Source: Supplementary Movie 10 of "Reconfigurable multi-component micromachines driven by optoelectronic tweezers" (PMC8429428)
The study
The authors project light patterns onto a photoconductive chip under an AC voltage. Lit areas act as virtual electrodes and repel objects (negative dielectrophoresis). Patterns shaped like toothed rings hold and turn SU-8 plastic micro-gears (standard diameter 200 µm), which stir the liquid around them.

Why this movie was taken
To compare two ways of transporting one B-16 cell, suspended in sucrose medium. Microscope view, no fluorescent marker; the projected light looks pale yellow-orange on blue. Two clips run one after the other. Clip 1: two micro-gears turn at 300°/s inside two ring patterns joined by a lit rectangle (32 × 80 µm). Clip 2: the light pattern only, no micro-gears in the rings. The chip is moved relative to the projected image, so the pattern stays in place on screen while the background shifts. The printed label gives the translation speed (35 µm/s in clip 1, 13 µm/s in clip 2); an arrow marks the cell. No clock or scale bar is seen in the frames checked; playback rate is not stated.

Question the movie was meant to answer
How does the cell behave relative to the moving pattern with and without the rotating micro-gears?

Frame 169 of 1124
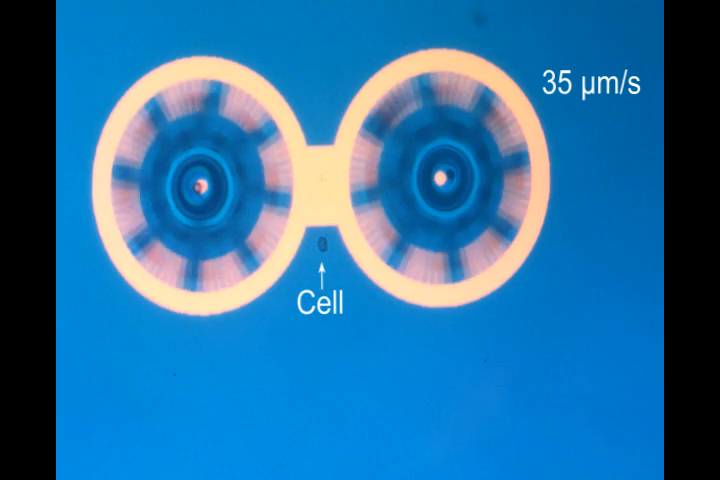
The living part of this system is one B-16 cell, a mouse melanoma cell held in suspension. With no adhesion it cannot crawl, so any displacement here comes from outside forces. In the AC field above a lit area, the cell is pushed toward darker regions by negative dielectrophoresis, probably because its insulating membrane makes it less polarizable than the sucrose medium at the frequency used. Moving the chip also carries liquid past the pattern, and the resulting viscous drag, which rises with speed, tends to leave the cell behind. The rotating micro-gears add a third influence: stirred flow that could draw the cell in, hold it or expel it. The experiment asks whether that flow helps the cell keep pace with the pattern, compared with light alone.

Now, in the 35 µm/s clip, the cell sits in the dark notch between the two rings, just beyond the end of the lit bridge and not touching it. It is compact and slightly oval, roughly 10–20 µm long judged against the gears, with no spread processes, as expected for a detached cell. Both gears are seated in their rings. This position is consistent with repulsion from the light balanced by flow, but one frame cannot show that the cell is stably held or which way the liquid moves.

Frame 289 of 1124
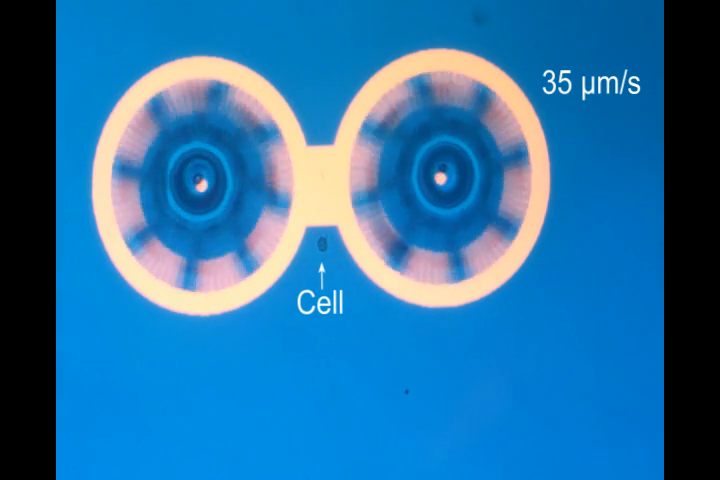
The B-16 cell is being carried with the pattern. It keeps its place in the notch while specks in the background move toward the rings and bridge, by more than 100 µm over the interval judged against the bridge, or several cell lengths. The pattern is therefore advancing over the chip with its notch side leading, so the cell rides ahead of the bridge. Passing liquid should press the cell back toward the bridge, while negative dielectrophoresis pushes it forward and the ring flanks probably keep it centred. The steady gap fits a balance of these forces and supports the stable hold left open earlier.

The gear teeth keep changing position, so stirring continues, but the specks pass too far from the notch to show the local flow. The gears' contribution therefore still needs the light-only comparison. The cell stays compact, with no visible swelling or blebbing, although outline alone does not establish viability.

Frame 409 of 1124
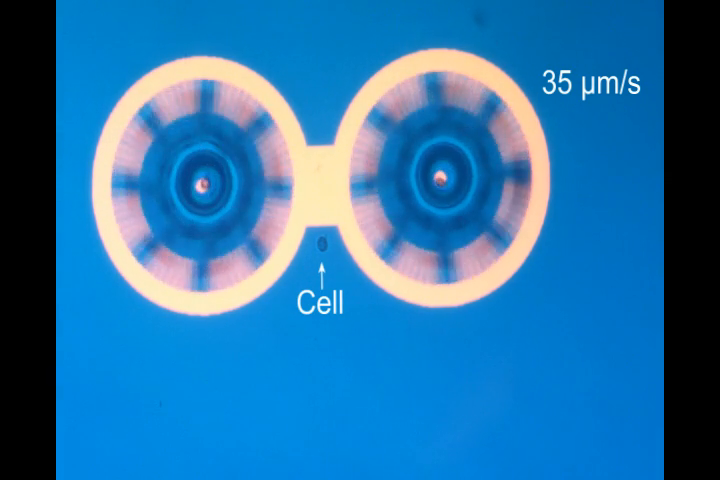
The B-16 cell remains held and is still being carried ahead of the bridge, its gap and centring unchanged to within about 1 µm while the chip moves by roughly another 170–180 µm, judged against the bridge. The travel is not steady: specks on the chip now pass about a third faster than at the start and are still gaining speed, whereas the gears keep the same turn per captured step. Drag on the cell should therefore be rising, yet it keeps pace. At this scale inertia is negligible and forces balance almost instantly. Ignoring gear-driven flow, keeping pace at 35 µm/s would take several piconewtons against Stokes drag, more close to the chip surface.

One speck crosses straight into a lit ring without slowing or turning aside, whereas the cell never enters the light. The speck is probably stuck to the chip, so it marks chip travel rather than liquid flow, which refines my earlier use of such specks. The gears keep turning without visibly displacing the cell, but this does not show whether their flow helps hold it. The cell's outline stays compact, and any rolling is unresolved.

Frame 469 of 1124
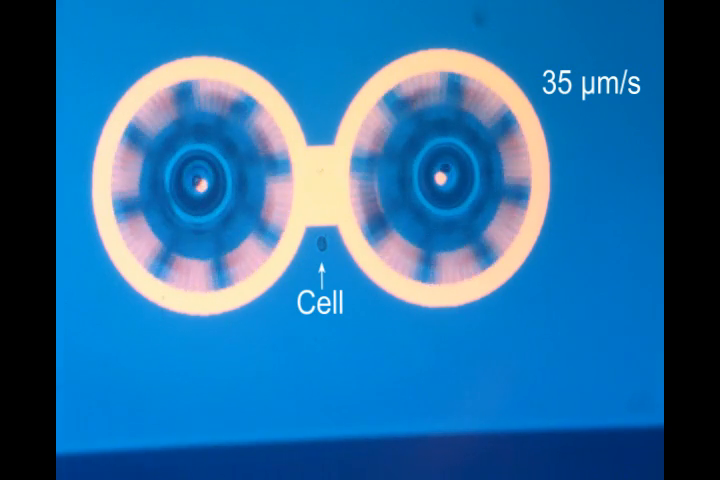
The B-16 cell is still being transported ahead of the bridge, centred, as the chip moves by roughly another 110 µm. Specks on the chip now pass about 1.7 times faster than at the start, with the gears turning at the same rate per captured step, so the hold has outlasted several more cell lengths of travel and a marked rise in drag. The cell's gap is only about 1 µm narrower than at the start. A stiff restoring push would give such a small retreat, although this does not separate electrical repulsion from gear-driven flow. The teeth pass with no visible displacement of the cell.

A straight-edged dark zone has now entered on the leading side and approaches at about the pace of a speck on the chip. It is probably a fixed boundary of the chip or chamber rather than anything the cell or the flow has produced. Such a boundary could alter the electric field or confine the liquid, but it is still far from the cell, which shows no response. The cell's outline remains compact.

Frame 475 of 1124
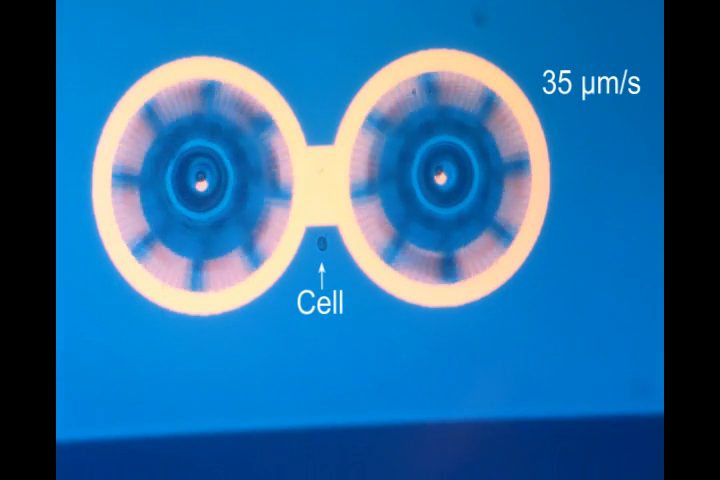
The B-16 cell continues to be carried, with its gap from the bridge and its centring unchanged while the straight boundary approaches by about 12 µm, roughly one cell length. The boundary is still almost 200 µm ahead of the cell and has provoked no visible shift, so any field or flow disturbance near it has yet to affect the hold.

The tooth positions in the two gears shift as mirror images, so the gears probably counter-rotate. Their facing sides would then drive liquid in the same direction along the bridge, while sideways flow largely cancels on the midline, where the cell sits. This could help centre the cell, alongside repulsion from the ring flanks. The teeth look alike and move far between frames, so they leave the sense of rotation ambiguous. A darker sector among the right gear's teeth helps: it passes from the flank facing the bridge to the leading side. The facing teeth therefore probably sweep from the trailing side toward the cell's side, pushing liquid out through the notch. No tracer near the cell shows that flow.

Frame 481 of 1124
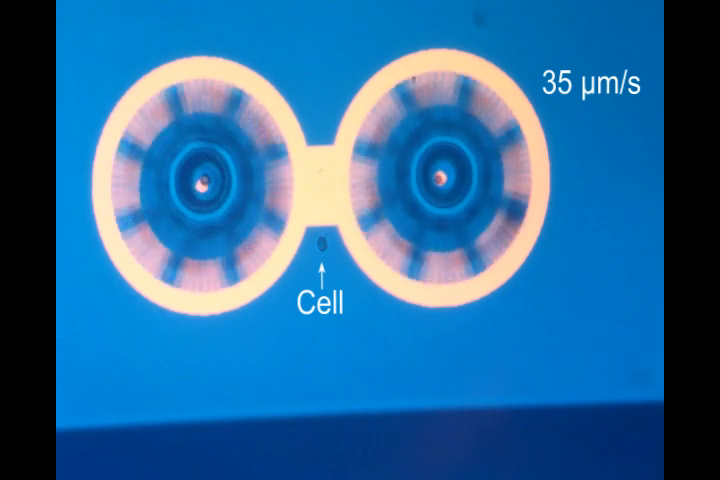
The B-16 cell is still held in its place ahead of the bridge. The straight boundary has come about 12 µm nearer, to roughly 175 µm from the cell, and the cell shows no response in position or outline.

The right gear's darker sector has moved on from the leading side to the outer flank in two steps of about 32°, continuing the sense seen before. The teeth alone appear to slip back by about 13° per step, but that is a false impression: each tooth really advances by one 45° spacing minus 13°. The left gear mirrors it. The facing teeth thus sweep from the trailing side toward the cell's side, probably driving liquid out past the bridge end. That outflow would help push the cell forward against the drag of travel, alongside negative dielectrophoresis, but no tracer shows the flow itself.

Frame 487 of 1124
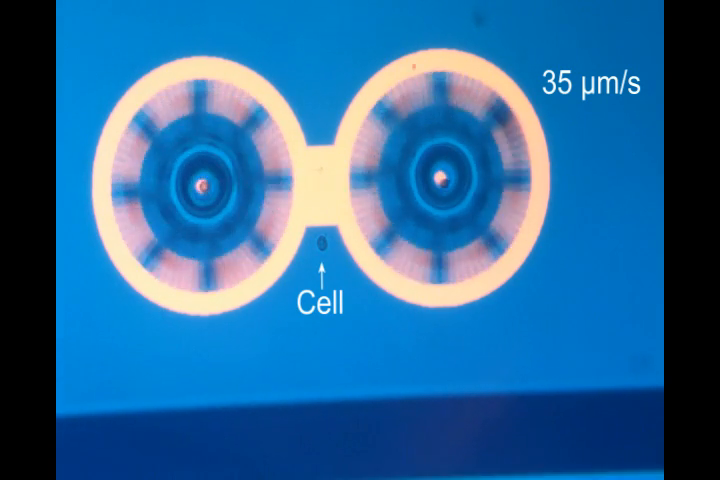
The B-16 cell is still held ahead of the bridge with no visible change in position or outline, while the chip advances by about another 13 µm, roughly one cell length. A small speck crosses from the right gear's toothed zone into the lit ring by a similar distance, without being swept sideways as the teeth turn. It is therefore probably fixed to the chip, and it shows chip travel but not the strength of the stirring.

The right gear's darker sector climbs the outer flank toward the trailing side in two steps of about 32°, while the left gear steps in the opposite sense. This repeats the pattern in which the facing teeth sweep toward the cell's side, so outflow through the notch remains the likelier stirring.

The dark zone's far edge has appeared, so it is a strip roughly 85–90 µm wide, perhaps a feature patterned on the chip, rather than the chip or chamber edge I suggested. Its near edge is about 160 µm from the cell, and the hold is still undisturbed.

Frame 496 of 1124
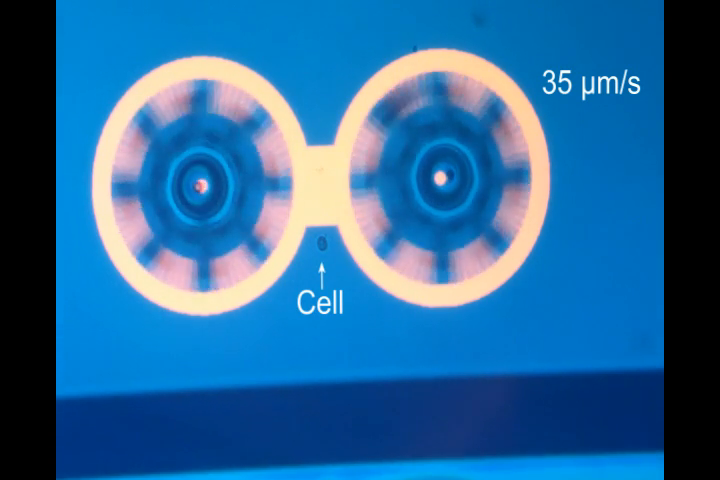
The B-16 cell is still carried ahead of the bridge, with no visible change in gap, centring or outline while the chip advances by almost 20 µm. The dark strip's near edge is now about 140 µm away, still without any effect on the cell. The small speck has crossed the lit ring and emerged outside it, keeping pace with the strip, which supports its being fixed to the chip.

The darker sector among the right gear's teeth, whether part of the gear or debris swept with it, moves around the trailing side from the outer flank toward the bridge side in steps of about 32°. It has now been followed most of the way round the gear in one sense. On the inner flank that sense sweeps teeth toward the cell, so the stirring would push liquid out through the notch, perhaps helping repulsion drive the cell forward against drag. Liquid motion itself is still unmarked.

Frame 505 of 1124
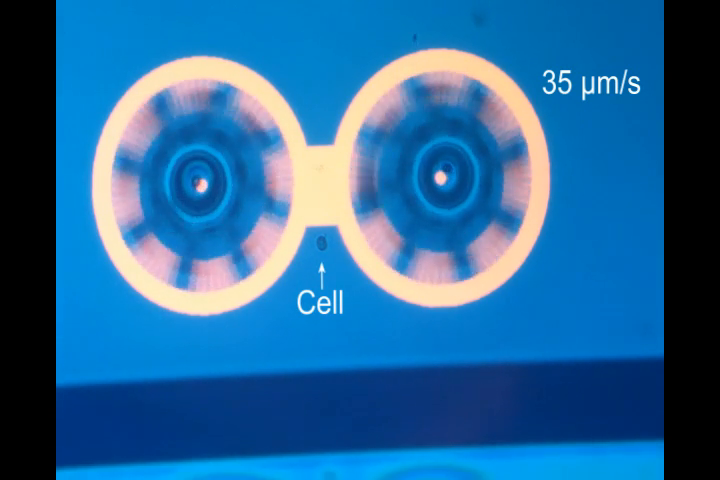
The B-16 cell is still being carried ahead of the bridge, its gap, centring and outline essentially unchanged while the chip advances by roughly another 12 µm, about one cell length. The dark strip's near edge is now about 125–130 µm from the cell, with no visible effect on the hold.

The darker patch in the right gear swings on by roughly 60–70°, from the trailing side to the flank facing the bridge, in two steps that match a 45° tooth spacing minus the teeth's apparent 13°. The gears probably drive liquid out past the notch, helping push the cell forward against drag, though no tracer shows that flow at the cell. Set against chip travel, the gears now turn less than the quoted 300°/s and 35 µm/s imply. The gears have not slowed per captured step; the chip has sped up, from about 40 µm per gear turn early in the clip to nearly 70 µm now. The early ratio fits the quoted pair of speeds, so the cell may be riding through faster flow than the label states.

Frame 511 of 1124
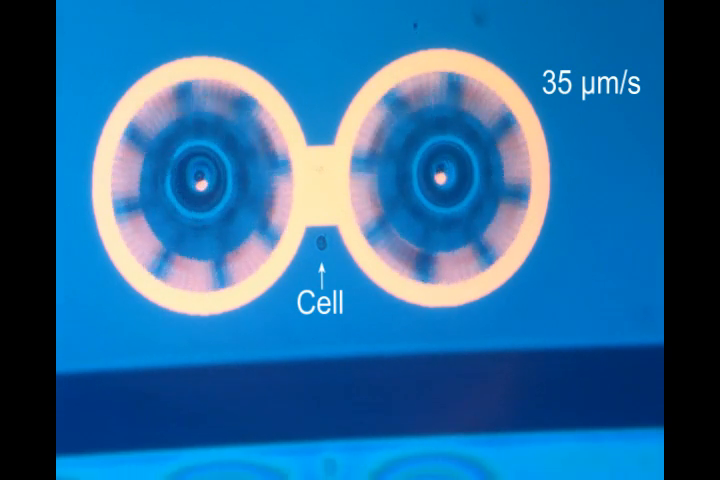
The B-16 cell is still carried at the same gap ahead of the bridge, centred and compact, while the chip advances by another 12 µm or so, roughly one cell length. The dark strip's near edge is now about 115 µm away, with no response from the cell.

The right gear's darker patch sweeps another 60–70° in two steps, from the flank facing the bridge, past the part of the ring nearest the cell, to the leading side. The patch has now been followed along the inner flank itself, which further supports teeth sweeping toward the cell's side there and probably driving liquid out past the notch.

The cell does not visibly shift as this irregular sector passes. Any pulses from individual teeth are therefore probably small or smoothed across the lit ring, although a brief wobble could fall between captured steps. The steady hold still cannot separate a push from the stirring from electrical repulsion alone; the light-only clip must test that.

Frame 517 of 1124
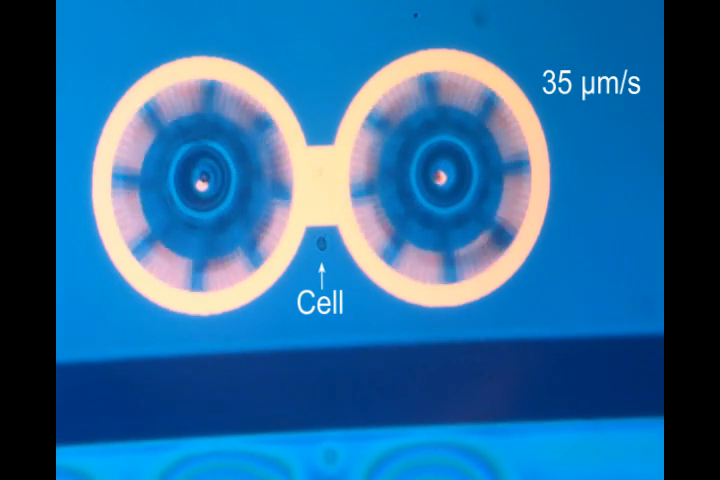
The B-16 cell is still held at the same gap from the bridge, centred and compact, while the chip advances another 10 µm or so, nearly one cell length. The dark strip's near edge is now about 105 µm ahead without any visible response. Curved outlines beyond the strip move in step with it, suggesting a patterned part of the chip and not a disturbance in the liquid.

The right gear's darker patch swings another 60° or so in two roughly equal steps, across the leading side toward the outer flank. Continuing in the same sense, it reinforces the view that the facing teeth sweep toward the cell's side and probably push liquid out through the notch. The gears' turn per captured step is the same as at the start, so the stirring has probably stayed constant while drag from the faster chip grew. The cell answered that rise with a retreat of only about 1 µm. It does not shift as this irregular sector moves away, fitting a hold set by the averaged flow and electrical repulsion rather than by any one tooth.

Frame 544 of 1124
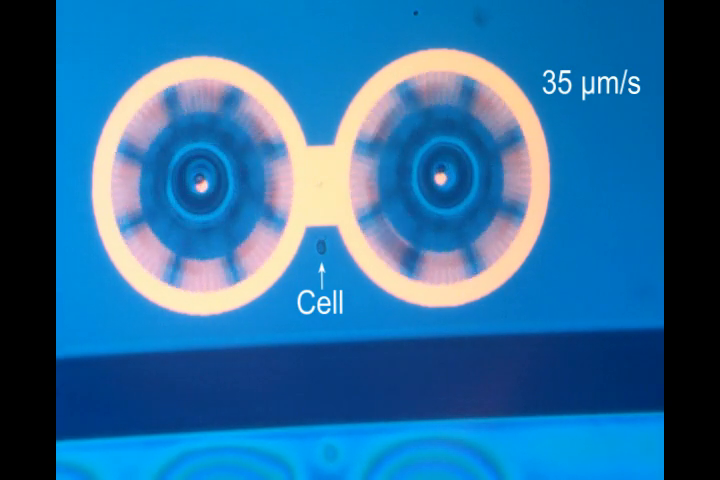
The B-16 cell has settled slightly farther from the bridge as chip travel dies away. The dark strip gains only about 5 µm over an interval several times longer than the last, nearly all of it early on. Over that same early phase the cell's gap widens by roughly 3 µm, then stays put. This is the relaxation expected when passing liquid stops pressing the cell back toward the light, and the first visible sign that drag during travel was setting its distance from the bridge.

The gears do not stop: the right gear's dark patch sweeps on by about 270° in the same sense, so stirring continues without translation. If repulsion and stirring both pushed outward, the cell should keep drifting away, yet it holds once resettled. This weakens my reading of a flow pushing it out past the notch; some inward flow at the cell, a rapidly fading repulsion or friction with the chip surface may restrain it. The pause is brief, so slow drift remains possible.

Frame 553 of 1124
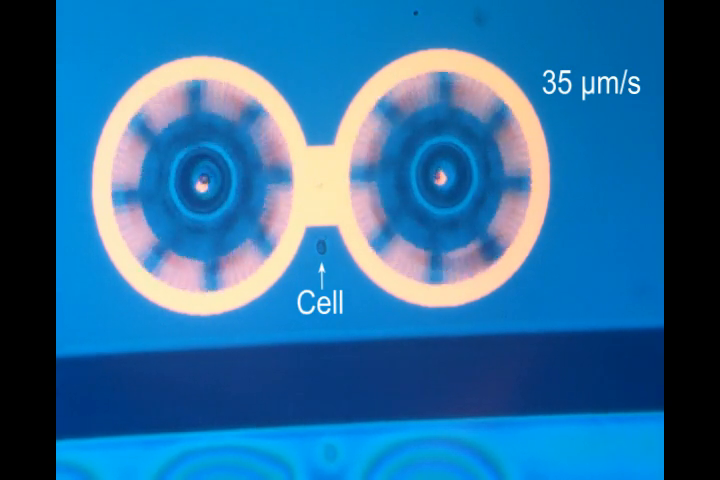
The B-16 cell stays parked off the end of the bridge, with its gap, centring and oval outline unchanged and the chip almost at rest, shifting by no more than 1–2 µm. With little drag from travel left, the cell shows no further outward drift, which extends the evidence for a resting position. The test is brief, though, and friction with the chip could also hold it.

The gears step onward by about 70° in total: the right gear's dark patch passes from the side nearest the cell, across the leading side, toward the outer flank, the same sense as before. The teeth then barely move at the end, perhaps a repeated image rather than a true stop.

A faint nub on the cell's bridge-facing side, perhaps a small bleb or attached debris, keeps its orientation throughout. The cell is therefore not visibly spinning in the image plane, as expected if the counter-rotating gears' shear largely cancels on the midline, although surface contact could also prevent rotation.

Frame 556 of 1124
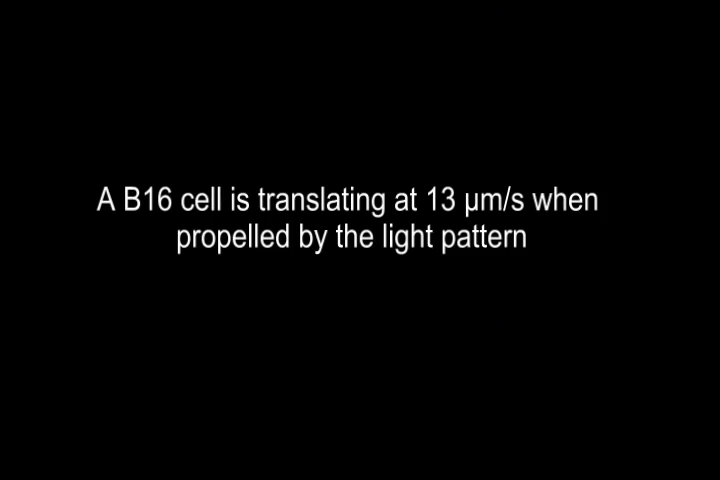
The clip with gears has ended with the B-16 cell still parked in the notch, never seen to touch the light or escape. No cell is in view now: a title card announces a B16 cell translating at 13 µm/s "when propelled by the light pattern". That is the authors' description, not yet something this movie has shown.

Without gears, no teeth would stir the liquid, so repulsion from the light should be the main force pushing a cell forward. Stokes drag scales with speed, so at 13 µm/s a similar cell would need only about 37% of the force required at 35 µm/s. If light alone holds a cell only at the lower speed, the gears probably add useful thrust or confinement. A hold at 13 µm/s alone, however, would not show that this is the limit. The card also does not say whether it is the same cell, and differences in size or membrane properties could alter both repulsion and drag.

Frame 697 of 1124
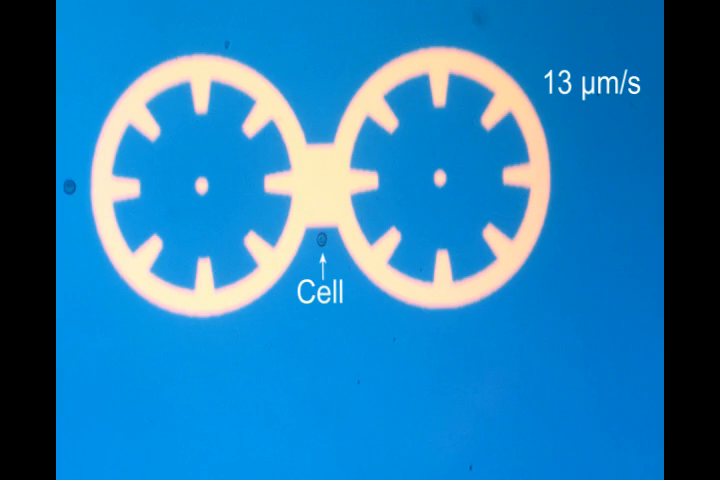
A suspended B-16 cell now sits in the same kind of dark notch as in the first clip, centred just beyond the end of the lit bridge, but with no gears in the rings. The cell's gap is about 5 µm, judged against the bridge, so light alone is at least compatible with this position. With no teeth stirring the liquid, negative dielectrophoresis from the bridge and ring flanks is probably the main force acting here. One frame cannot show that the cell is being carried, or that 13 µm/s is its limit.

The cell is compact, roughly 12–14 µm across. The rings, which should be circular, are stretched along the travel axis, so the cell's oval outline is at least partly an imaging effect.

A similar-sized round body, probably another cell, lies outside the left ring, beyond the notch. If it drifts with the chip while the marked cell keeps its place, it will serve as an untrapped comparison.

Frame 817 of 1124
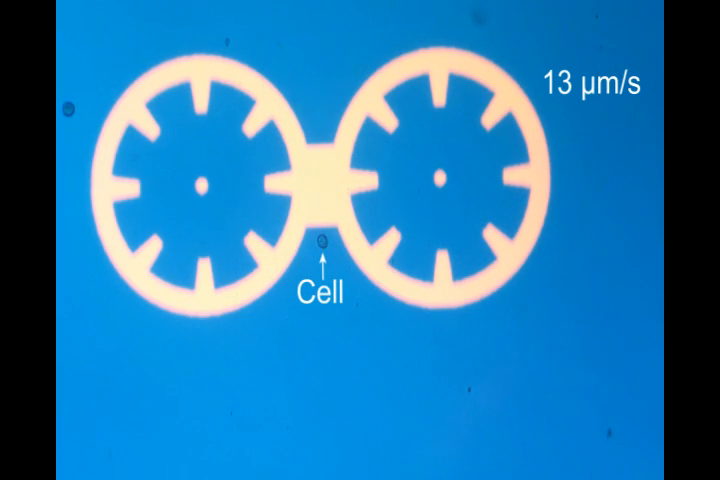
The light pattern alone is now carrying the B-16 cell: it stays centred ahead of the bridge while chip-borne specks pass back toward the pattern by roughly 75 µm, five or six cell lengths. The round body outside the left ring, probably another cell, travels back with those specks at the same nearly even pace. It therefore serves as the untrapped comparison: without the notch, a body goes with the chip, though it may be stuck there.

With no gears stirring, negative dielectrophoresis is probably supplying the forward push against drag. The outside body passes about a cell width from the ring without visible sideways deflection, which suggests that repulsion is short-ranged or that the body adheres.

The marked cell's gap widens by about 2 µm early on, then holds. Rising drag would narrow the gap, so this is more likely a small settling or reorientation. Gears are thus unnecessary for carrying a cell at 13 µm/s, but this does not show whether light alone could manage 35 µm/s.

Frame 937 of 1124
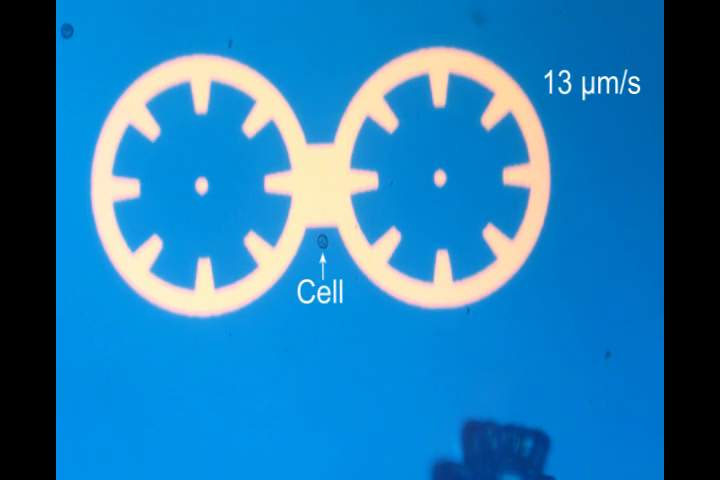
The light pattern is still carrying the B-16 cell at a steady balance. The cell's gap of about 7 µm from the bridge, its centring and its outline are unchanged while chip-borne specks pass back by another 75 µm or so, at an even pace. The small widening I described earlier has not continued, which supports a brief settling over a slow creep away from the light. Repulsion from the bridge probably still matches drag, while the ring flanks limit sideways escape.

The untrapped round body falls behind the marked cell by the same 75 µm, showing again that only the body in the notch gains on the chip.

A dark, tooth-edged object, perhaps an idle micro-gear or other SU-8 piece, enters on the leading side and moves with the specks, so it is probably resting on the chip. What is visible lies well to one side and over 150 µm ahead, and the cell shows no response.

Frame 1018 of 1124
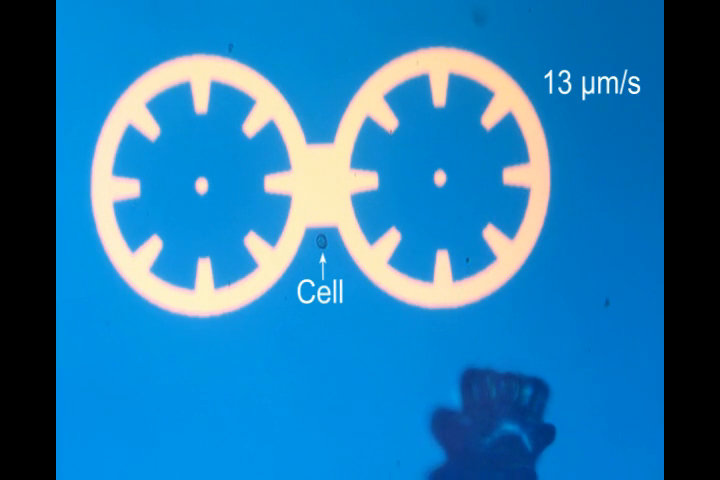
The light pattern is still carrying the B-16 cell, which has now gained about 200 µm, some 15 cell lengths, on the chip since this clip was first noted. Over this interval the chip moves back by about another 50 µm at an even pace, yet the cell keeps its gap of about 7 µm and stays within 1–2 µm of the midline. Repulsion probably still balances drag.

A speck passes straight through the lit ring into its dark interior without slowing or turning. It is probably stuck to the chip, whereas the cell, free to move, stays out of the light. The untrapped round body has been left behind and out of view, so that comparison ends here.

The tooth-edged object shows more of its blurred, irregular outline, perhaps a tipped micro-gear or SU-8 fragment rising out of focus. It is now about 120 µm ahead and well to one side, and any liquid it diverts has not visibly displaced the cell.

